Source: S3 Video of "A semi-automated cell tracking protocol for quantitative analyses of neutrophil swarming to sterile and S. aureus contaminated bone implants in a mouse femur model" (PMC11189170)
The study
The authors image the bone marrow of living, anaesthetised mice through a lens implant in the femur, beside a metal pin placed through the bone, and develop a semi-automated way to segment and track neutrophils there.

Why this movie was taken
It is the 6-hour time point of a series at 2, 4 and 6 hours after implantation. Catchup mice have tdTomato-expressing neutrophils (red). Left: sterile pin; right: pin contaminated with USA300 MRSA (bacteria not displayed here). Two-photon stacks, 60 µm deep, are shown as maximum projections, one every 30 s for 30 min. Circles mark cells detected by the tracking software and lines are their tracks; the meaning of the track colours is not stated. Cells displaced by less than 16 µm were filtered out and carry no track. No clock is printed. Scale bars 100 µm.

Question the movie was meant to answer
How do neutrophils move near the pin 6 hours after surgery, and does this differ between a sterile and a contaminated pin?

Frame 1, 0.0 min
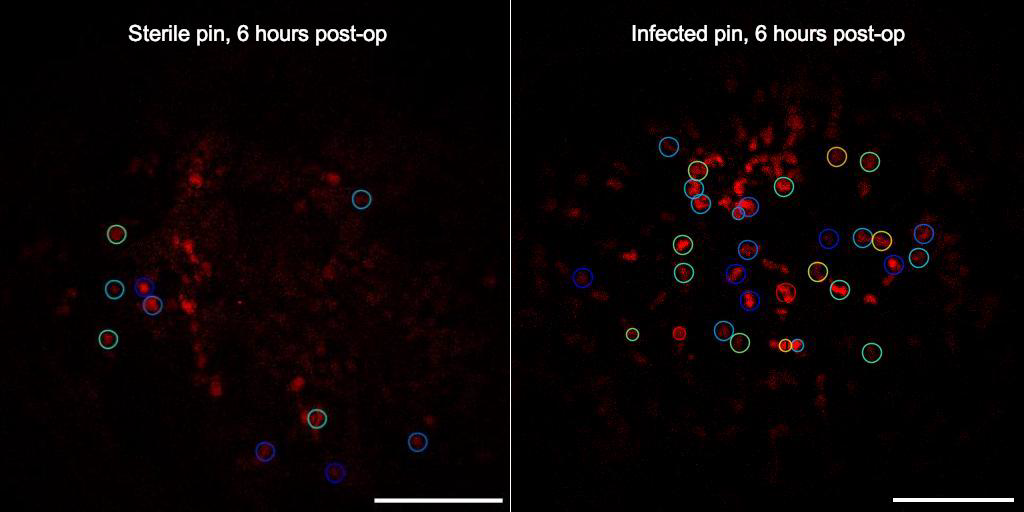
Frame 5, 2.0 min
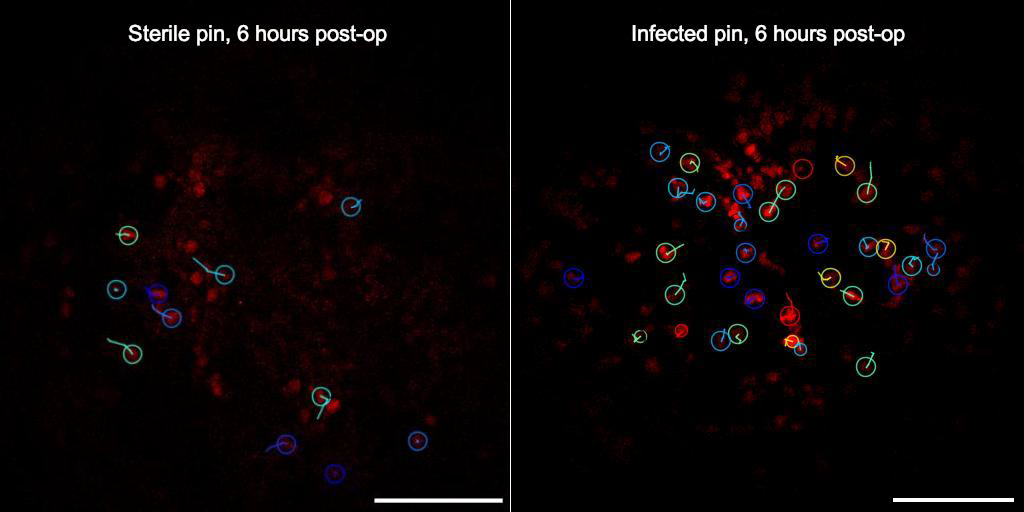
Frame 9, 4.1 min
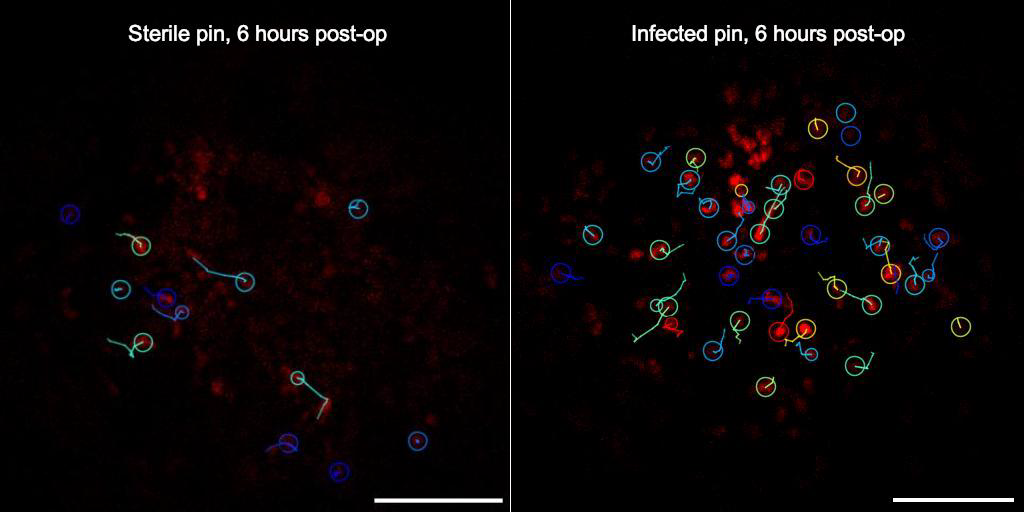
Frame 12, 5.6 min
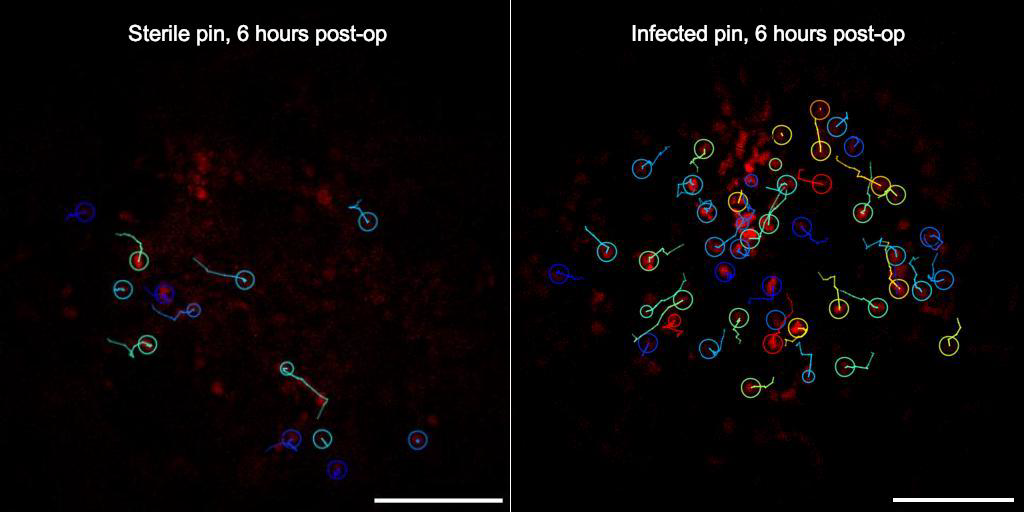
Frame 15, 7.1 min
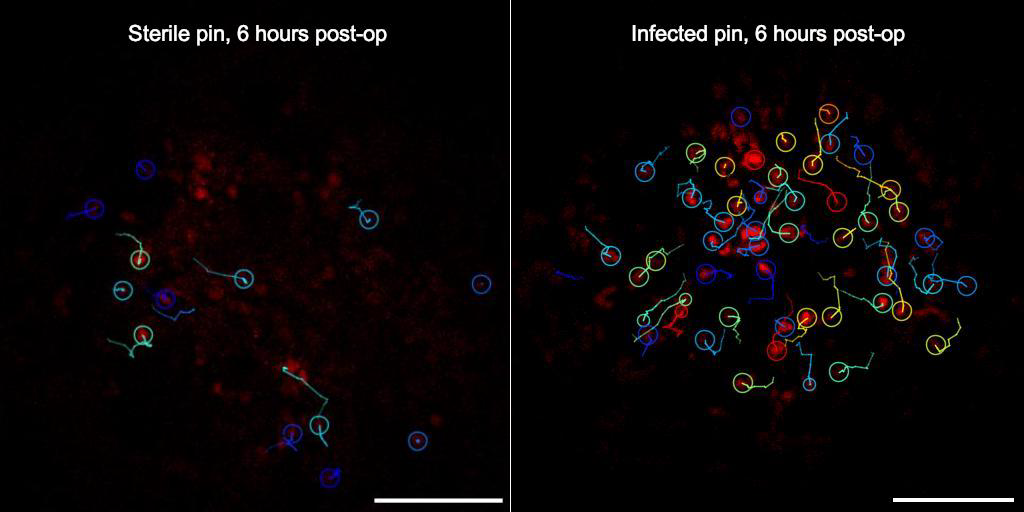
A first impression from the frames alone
The shared movement fans out: cells on opposite flanks of the crowd head apart. Seen: the notes describe one common heading, but the tracks spread. By 2-7 min many neutrophils on the left of the crowd run down and left, several on the right run down and right, and central ones run mostly down. At 25-30 min the same layout returns: two upper-left cells file leftward, upper-right cells run right and down, and a central cohort runs almost straight down. There are exceptions, including cells moving inward. Inference: a single distant attractant would align or converge headings, whereas a fan suggests either dispersal from the crowd (desensitised or repelled cells leaving a spent focus) or local expansion of the marrow, for example by oedema or haematoma around the pin. Dispersal or reverse migration after swarming is known elsewhere; it is not shown here.

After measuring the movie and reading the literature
Neutrophil stream splays slightly, with no net spreading
In one recording beside an infected bone pin, 122 tracked neutrophils mostly drift together down the picture and splay somewhat to one side, but the sideways spreading is cancelled by bunching along the stream, so the tracks show no net spreading of the kind that scattering or swelling would give.

Two tests this claim needs could not be made: no static tissue label exists in these movies, and only 7 of 122 tracks lie above the crowd, so dispersal upward is barely tested. What follows is one field.

At six hours, neutrophils beside the infected pin look as if they fan out from the crowd. The 122 tracks I recovered mostly stream together, 2.7 µm/min down the image, polar order 0.51. Flank headings do differ over the half hour: 27 tracks left of the crowd go down-left (146°), 54 right of it go straight down (87°), a gap larger than in any of 3000 permutations; split at the field centre, 41°, p=0.009. So the reader saw something real but one-sided. At 2-7 min it depends on the dividing line; at 25-30 min it was not found (p=0.71-0.88).

Radial scattering or swelling needs net spreading. Sideways spreading (+0.012/min) is cancelled by bunching along the stream (-0.0135); the sum is -0.001 [-0.011, 0.0085], and red-channel tracking of circled cells agrees. Cells do move away from the crowd at 1.2-1.6 µm/min, but none of that remains in any of four windows once the common drift is removed. One-sided departure downward therefore stays open. The measure recovers injected expansion in simulation and finds convergence in both sterile panels fitted and in S4.

The eye overstates spreading. Placed at their ends, where circles sit, tracks give divergence +0.017; at starts -0.021; at middles -0.002. Simulated drifting walkers without divergence give +0.019, -0.017, +0.001. But this widens the heading gap only from 46° to 64°, and short tails in the reversed movie converge sideways, so a true splay remains.

It repeats in none of three other infected recordings, though bunching along the stream does in S1 and S2; S7 duplicates S2. Against cell crawling as the sole cause, 276 uncircled blobs also drift down at 0.86 µm/min with a weaker strain of the same form. They may be faint neutrophils, drift or tissue; static objects were subtracted, so this is unresolved.

The paper reports speed and straightness, not heading; its directionality is displacement over distance. Swarm desensitisation and reverse migration are known elsewhere; nothing here requires them. My reading: a shared stream with a weak local splay. Its cause (pin curvature, vessels, several targets) is untested. Three-dimensional tracks with pin and vessels labelled would settle it.

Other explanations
Dispersal from a spent swarm: radial scattering predicts outward excess and positive divergence. Against: excess 0 within about ±0.7 µm/min (SE) in 4 of 4 windows, divergence near zero. For: cells do leave downward; only 7 tracks above the crowd, so one-sided departure is open. About 15%.
Marrow expansion: predicts positive divergence, also in cells that barely move. Against: 276 uncircled blobs give divergence -0.0049 [-0.0087, -0.0015]. Caveat: min-projection subtraction removed static objects and these blobs include faint movers, so this is a weak label. About 4%.
Drift, tissue motion or stabiliser residue: uncircled blobs move down at 0.86 µm/min [0.63, 1.13] and show the same strain pattern more weakly (dvx/dx 0.0023 [-0.0004, 0.0046], dvy/dy -0.0072 [-0.010, -0.0048], strain 0.0095 [0.0061, 0.0132]). So part of stream and splay may be shared motion, or faint neutrophils doing the same. S4 green haze shifts 0.7-5 px by region, with no way to tell tissue from noise. About 8%.
Pure reading/field-edge bias: explains divergence at circle positions, not the mid-point heading gap. About 8%.
A single distant attractant giving parallel headings fails for the whole movie, but not within 14-25 or 25-30 min.

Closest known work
PMC11189170 (opened): nearest; same movie; reports faster, longer neutrophil paths at infected pins. Left as new: only the heading field of one recording.
PMC11493610 (opened at passages): review describing GRK2-dependent desensitisation that limits swarming, and reverse migration out of injured tissue; matches the reader's dispersal idea, but in lymph node, liver and zebrafish, and not measured here.
PMC5735140 (opened at passages): femoral marrow imaged through the same kind of lens system; proposes passive displacement of vessels and stroma by moving or dividing marrow cells; relevant to tissue motion.
PMC10777075 and PMC7187339: abstracts in search results only (late swarm phases on a chip; motion artefacts).

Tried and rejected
First circle detectors gave false hits at track crossings; a score threshold, colour-matched linking and a check for a drawn line under each step removed most. One parallel run returned nothing. I expected the time-reversed movie to fan out equally; in short tails it does not, so 'pure reading bias' was dropped, and an earlier 'artefact' verdict was narrowed. The whole-track mid-point test missed the sideways gradient (p=0.33); the step-level test found it. The S4 green channel as a static reference was inconclusive. The vessel or collagen test cannot be done with these movies.

